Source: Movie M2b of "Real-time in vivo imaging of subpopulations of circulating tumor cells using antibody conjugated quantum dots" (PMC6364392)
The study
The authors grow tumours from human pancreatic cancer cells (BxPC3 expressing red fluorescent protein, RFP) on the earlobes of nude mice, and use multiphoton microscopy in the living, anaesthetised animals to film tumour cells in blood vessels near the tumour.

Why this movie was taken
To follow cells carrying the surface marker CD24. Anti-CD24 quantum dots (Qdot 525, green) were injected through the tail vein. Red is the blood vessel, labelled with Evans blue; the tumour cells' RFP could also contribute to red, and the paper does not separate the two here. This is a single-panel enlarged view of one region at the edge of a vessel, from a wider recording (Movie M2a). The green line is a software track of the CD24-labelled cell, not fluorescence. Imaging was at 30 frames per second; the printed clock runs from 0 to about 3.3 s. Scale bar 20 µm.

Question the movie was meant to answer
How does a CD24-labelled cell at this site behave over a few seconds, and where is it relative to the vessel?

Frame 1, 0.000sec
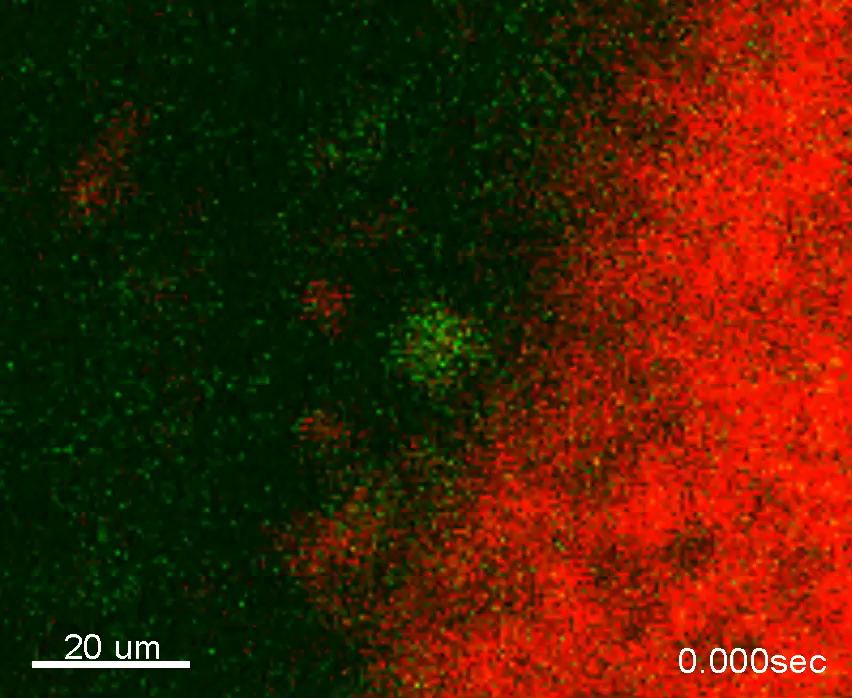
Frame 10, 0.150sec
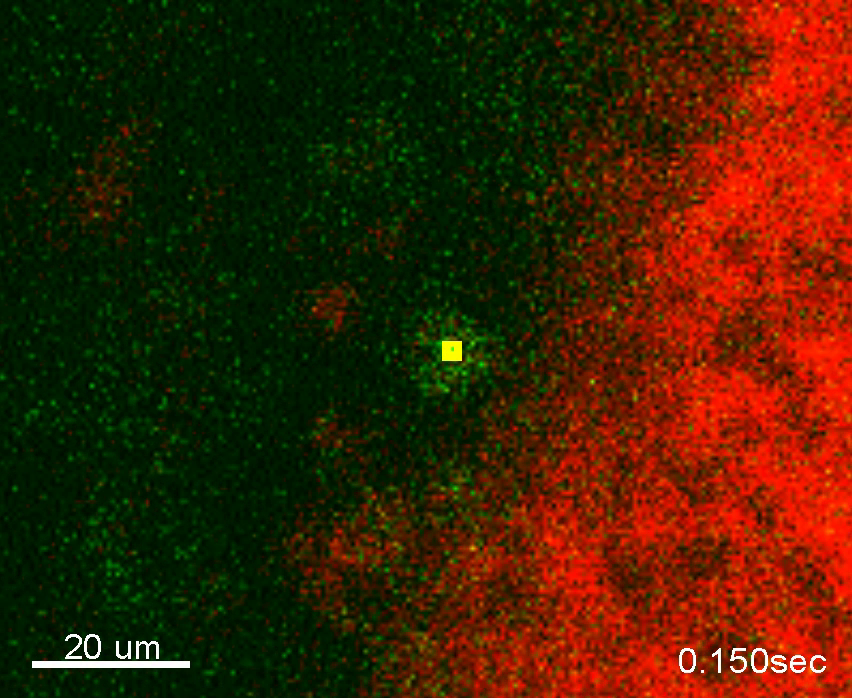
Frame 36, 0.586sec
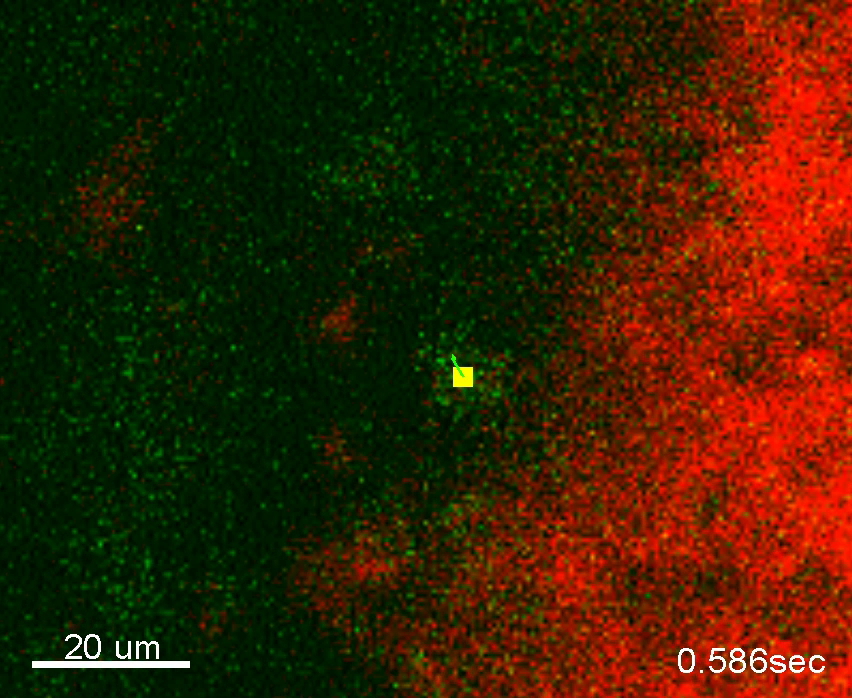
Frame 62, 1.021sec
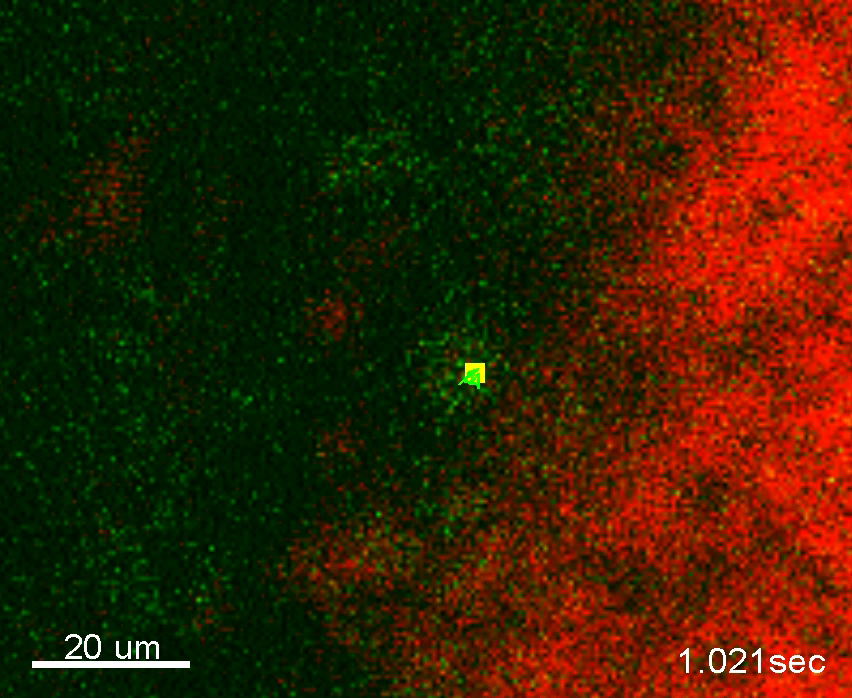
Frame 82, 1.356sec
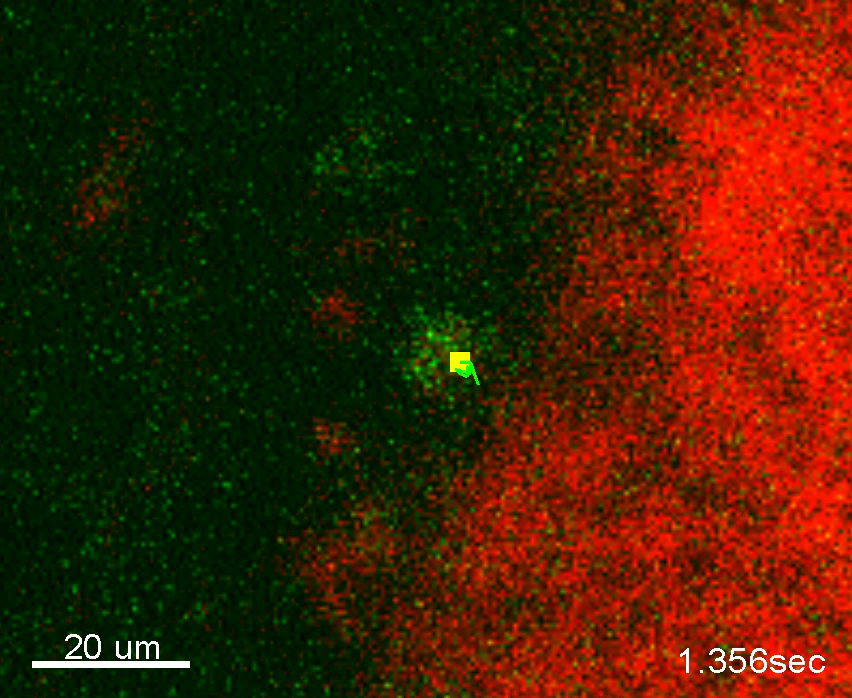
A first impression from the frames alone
The CD24-labelled cell repeatedly seems to move more than its neighbours when the tissue shifts, a bias dismissed case by case as error. Seen: in most shifts my notes measured, the cell moves in broadly the same direction as its patches but farther: about 3 versus 2 µm by 0.586 s, 3–4 versus 1 µm by 1.356 s, 3 versus 1–2 µm by 1.624 s, 3 versus 1–1.5 µm by 3.031 s and 3 versus 1.5–2 µm by 3.333 s. One step, at 3.065 s, matched. Each gap is near localisation error, but random error should not favour one sign. The cell still ends near its starting spacing, so this is reversible strain and not migration. Inference: the cell may be coupled to the vessel wall while the patches sit in other tissue that moves less, or it may lie at another depth in a tilting tissue. A changing slice through a large round cell could also shift its apparent centre.

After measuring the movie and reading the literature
Labelled cell follows vessel edge, not nearby patches
In one 3.3-second recording of one cell, each time the mouse ear shifts (probably with a breath) the CD24-labelled cell beside the vessel appears to slide up to about 2 µm farther than the tissue next to it, in the same direction as the vessel edge, and then slides back; a change in imaging depth or real movement of the vessel wall could each cause this, and the movie cannot fully separate them.

Two limits come first. This is 1 cell in 1 recording with 2 shift cycles, and the test that would settle the cause, a z-stack, cannot be run.

The claim was that the CD24-labelled cell moves farther than its two nearest patches whenever the tissue shifts. It does. The enlarged clip carries a track marker over the cell and shows each image about twice, so I measured in the wide recording, M2a, which has 100 images and no marker on the cell. Against surrounding tissue the cell's slope is 1.88 in x and 1.31 in y, with bootstrap intervals above 1. The two nearest patches have slopes of 0.94 to 1.01, and none of 15 other features matches the cell in both axes. In tissue-registered averages the cell sits about 2.3 µm down and right in images 12-35 compared with 60-88, while patch A is within 0.1 µm. The red channel agrees, at smaller size.

The excess follows the shift cycle: it grows as tissue drifts, reverses at 2 of 2 jolts about 1.65 s apart, and is about zero through a quiet second. The jolts are probably breaths, but there is no respiratory trace. At both onsets the cell steps up and left while patch A hardly moves, and the nearby vessel edge steps the same way. The red-channel step is weaker at the first onset, and two other patches shift about 1 µm at the second.

Is that attachment or optics? Depth clearly changes: when the excess is largest the cell has dimmed to 0.74 of reference, and the visible lumen shrinks. An object lying along a sloping wall would appear to slide when sliced at another depth. Over all images depth and tissue displacement explain the excess equally well (R2 0.69, 0.71). But in the later images alone depth explains little (0.17 against 0.51). The cell's disc does not shrink, the excess appears at full brightness, so the reader's refutation condition is not met, and 19 dark lumen spots near the cell shift the same way by about 40% of its amount. I put depth change as the main cause at 0.5 and real wall movement at 0.35; a mixture is likely. Mechanical attachment is untested.

Active migration is not needed for this displacement: it is reversible and tied to tissue shifts. The paper describes this cell as moving slowly toward peripheral tissue, shows it as a still in Fig 5, and in the text read compares it with no neighbour. Motion artefacts of this kind are well known (PMC7187339; PMC6037484). No other movie offered an independent test.

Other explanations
1. Real movement with the vessel wall (about 0.35). For: 19 lumen spots near the cell share the direction and about 40% of the size; cell and edge step together at 2 of 2 onsets; excess present at full brightness; late images favour tissue displacement over depth. Against: the cell exceeds the wall spots, so it is not simply intermediate in a lateral strain gradient; spots far below on the wall (w1-w3) go weakly the other way; brightness and lumen extent also change. Not exclusive with the depth explanation; a mixture is likely.
2. Localisation error or shared-reference bias (<0.03). Against: split-half 0.05 µm, both colour channels, bootstrap slopes.
3. Track-marker contamination (<0.02). Against: M2a has no marker on the cell.
4. Raster timing within a frame (<0.03). Against: patch A lies at almost the same rows and does not lead; the excess lasts more than 1 s.
5. Active crawling or transmigration (<0.03 for this displacement). Against: reversible, tied to tissue shifts, about zero in images 60-88. Slower migration over minutes is not tested by a 3.3 s clip.

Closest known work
Nearest opened: PMC7187339 (passages), a review of motion artefacts in multiphoton intravital microscopy; says small XY or axial disturbances can mislead the apparent displacement of small structures. Same principle. Left as new: only the measured case, one cell beside one vessel sliding more than adjacent tissue and in the direction of the vessel edge.
PMC6037484 (opened, passages): Galene; physiological motion, with lateral correction alone insufficient when tissue moves in three dimensions. Same cause; different tissue and purpose.
PMC3543396 (abstract seen, not opened): filtering intrinsic movement artefacts from two-photon movies.
PMC13387277 (abstract seen, not opened): non-rigid measurement of lateral vessel pulsation in retina; no cell.
Two searches for relative motion of wall-adjacent tumour cells found no direct match.

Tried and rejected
First tracking pass in the enlarged movie with the marker masked: templates off-centre and search range too small, so limits were hit; discarded for M2a. Single-frame tracking of lumen dark spots too noisy; replaced by tissue-registered averages, where single-spot split-half error is still about 0.3 µm and reaches about 1 µm for a few. The f17 offset in affine residuals shrank to (-0.08, +0.30) in direct registration: affine extrapolation, not used. Single-frame edge positions are noisy and hit a floor when the vessel advances: direction and timing only. The middle of each jolt (images 42-44, 91-94) has low match scores; displacements there are not relied on, although a few points passed the score cut in the 94-image regression. Dark-spot counts per epoch track averaging noise; not used. Not run: a z-stack test (no data) and a formal bootstrap of depth against tissue displacement.

